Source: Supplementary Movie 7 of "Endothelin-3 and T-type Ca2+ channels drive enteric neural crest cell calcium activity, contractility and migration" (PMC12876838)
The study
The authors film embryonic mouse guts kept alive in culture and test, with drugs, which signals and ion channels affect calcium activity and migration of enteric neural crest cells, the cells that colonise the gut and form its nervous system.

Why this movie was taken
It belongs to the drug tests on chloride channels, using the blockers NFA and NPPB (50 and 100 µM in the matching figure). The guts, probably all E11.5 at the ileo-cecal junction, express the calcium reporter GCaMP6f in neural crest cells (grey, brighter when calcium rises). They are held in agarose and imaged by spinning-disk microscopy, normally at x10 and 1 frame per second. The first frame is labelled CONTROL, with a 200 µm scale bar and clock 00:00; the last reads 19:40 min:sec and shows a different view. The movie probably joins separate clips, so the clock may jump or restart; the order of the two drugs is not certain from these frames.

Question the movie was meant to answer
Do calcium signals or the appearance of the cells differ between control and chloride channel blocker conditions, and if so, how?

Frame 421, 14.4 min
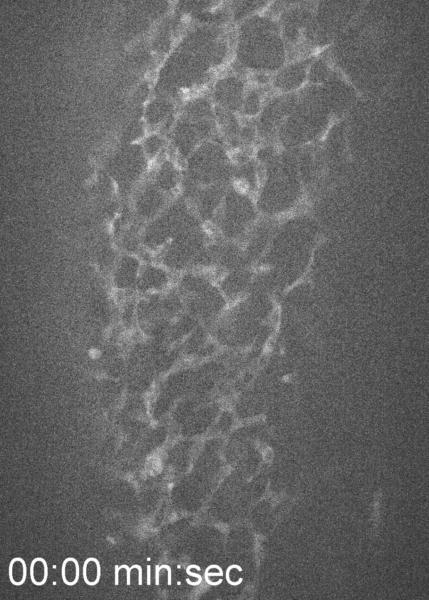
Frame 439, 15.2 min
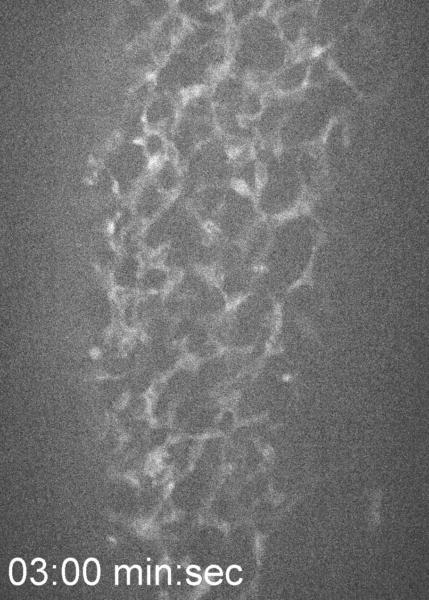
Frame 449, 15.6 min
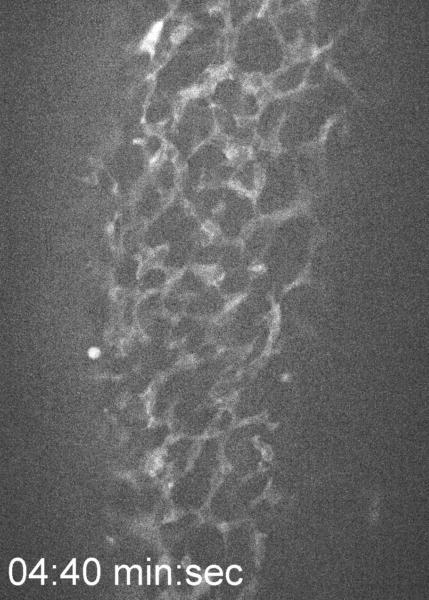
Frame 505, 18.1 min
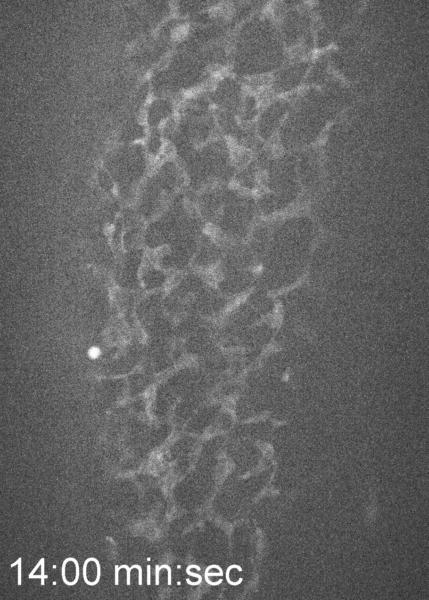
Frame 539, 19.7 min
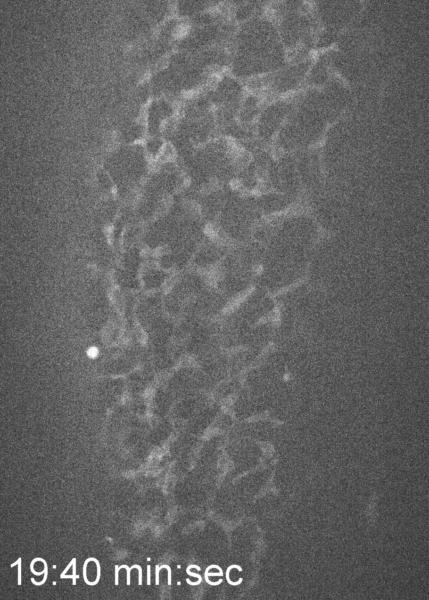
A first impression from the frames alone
Crest cells fire as bounded local patches, and one patch reaches cells lying within gaps. Seen: at 04:50 one cell and part of a neighbour light. At 05:00 a large patch around them is near saturation. At 05:10 only the starter is left. At 05:00 the lit set includes compact bodies that look separated from the main strand by dark gaps, and the patch edge cuts across the mesh while linked cells beyond it stay dim. Known: purinergic receptors are linked to early crest transients (PMC11363105). Inference: a diffusible signal such as released ATP would explain a bounded patch that crosses gaps better than spread through contacts alone. Links out of the focal plane could still join these bodies.

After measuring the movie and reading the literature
Known local calcium bursts, seen under chloride-channel blocker
In one embryonic mouse gut treated with a chloride-channel blocker, compact groups of neural crest cells lit up together with calcium three times at two sites, a rare wave-like event that the source paper already describes without the drug; this movie cannot show how the signal crosses from cell to cell.

What cannot be claimed comes first. The proposed cause, a diffusible signal such as ATP, is untested: the movie has no receptor or gap-junction block, no depth and only one frame per 10 s. The one spatial test possible did not favour it.

What is seen is solid but small: three bursts at two sites in one NPPB-treated gut. At 04:50 one crest cell lights; at 05:00 about seventeen cell areas around it are bright, many pixels saturated; at 05:10 only the first cell remains. The patch ends sharply: nearly all network within 50 pixels of its centre is lit and almost none beyond 90. Drift, repeats and splices are excluded. Bursts at 00:50 and 11:50 share one place at the top edge.

In the main burst, three lit bodies lie 7 to 15 pixels from the main group with weak signal between. Thin or deep links could be missed in one plane. Straight-line and along-network distance predict lit cells equally well. A leading cell is visible in one of three bursts; at 11:50 the neighbours lit before the central cell. Single-cell flashes also occur in this clip.

The event class is known. The source paper reports transients that sometimes spread radially, about 100-1000 times rarer than single-cell events, and says ATP and an ATP-breakdown inhibitor can raise wave activity. My rough rate is of the same order. Movie 3 shows two comparable bursts without a blocker label, one under EDN3 1 nM and one moving outward over about 10 s. So patches of this kind do not need NPPB. Movie 1 has a smaller spreading event in untreated tissue. The control and NFA clips of this movie have none, but they last about four minutes each and come from a different field.

Drug injury remains a possible trigger: NPPB kills these cells within a day and one central cell rounded up after its burst. The 05:00 starter recovered.

Could waves resist the blocker? Supplementary Fig. S11a and Fig. 3c plot total activity, not waves, so the viewed figures do not answer. Fig. S9b shows weaker EDN3-evoked transients under NPPB, while these bursts saturate; the drug may have acted incompletely. With one gut and three bursts this is a question for a recount, not a finding.

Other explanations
1. Contact or gap-junction spread, some links out of focus: about 30%. For: most lit cells join one strand network. Distance from the starter does not separate the models: AUC 0.933 straight-line against 0.885-0.936 along-network, depending on threshold and gap penalty. Against: only 7-20 grey levels on the bridges, one plane, one burst.
2. Drug-injured or dying cell exciting neighbours: about 20% as trigger. For: NPPB kills crest cells by 24 h; the persistent cell of the first burst later rounded up. Against: the 05:00 starter returned to baseline with its outline kept; at 11:50 neighbours lit before the rounded cell; similar bursts occur without the blocker label.
3. Focus jump, flash, display or splice artefact: under 3%.
4. Chance overlap of independent events: under 2%; median largest lit cluster 86 px against 8,276.
(1 and the diffusible route are alternative spread mechanisms, possibly combined; 2 concerns the trigger and can coexist with either.)

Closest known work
Nearest opened: PMC12876838 (source). Same cells, radial multicellular waves, purinergic modulation. Left as new: only that three such bursts occur in one NPPB clip, and the frame-level description.
Hao et al. (its ref. 23; not found in PMC search, not opened, known only through the source): crest multicellular waves dependent on purinergic signalling, about 1e-4 waves/min/100 µm².
PMC11363105 (opened by passages): GCaMP6f crest cells at E11.5; cites Hao for purinergic receptors; no radial patches in passages read.
PMC4370736 (opened by passages): NPPB 100 µM on E11.5 gut, no effect on migration; no calcium waves in passages read.
PMC5640625 (opened by passages): cultured astrocytes, persistent rise near and transient rise far from a stimulated cell; DCPIB and DIDS cut the transient part and ATP release. Similar pattern; other cell, mechanical trigger, other blockers.

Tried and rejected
Straight-line against along-network distance from the starter: no discrimination, so no support for diffusion. The free-fitted circle scores AUC 0.974, but its centre was fitted to the patch and lies about 23 px off the starter; not evidence. "Starter always leads": rejected, 1 of 3, reversed in 1. Death of the 05:00 starter: not supported. My first submission said no other movie had a confirmed patch and suggested Movie 3's rise was the EDN3 surge; viewing it showed two local bursts instead. NPPB hits at 465 and 478 are single-cell flashes. Movie 1 frame 519 discarded as a probable clip boundary. First cluster scan printed nothing, rerun in checks.

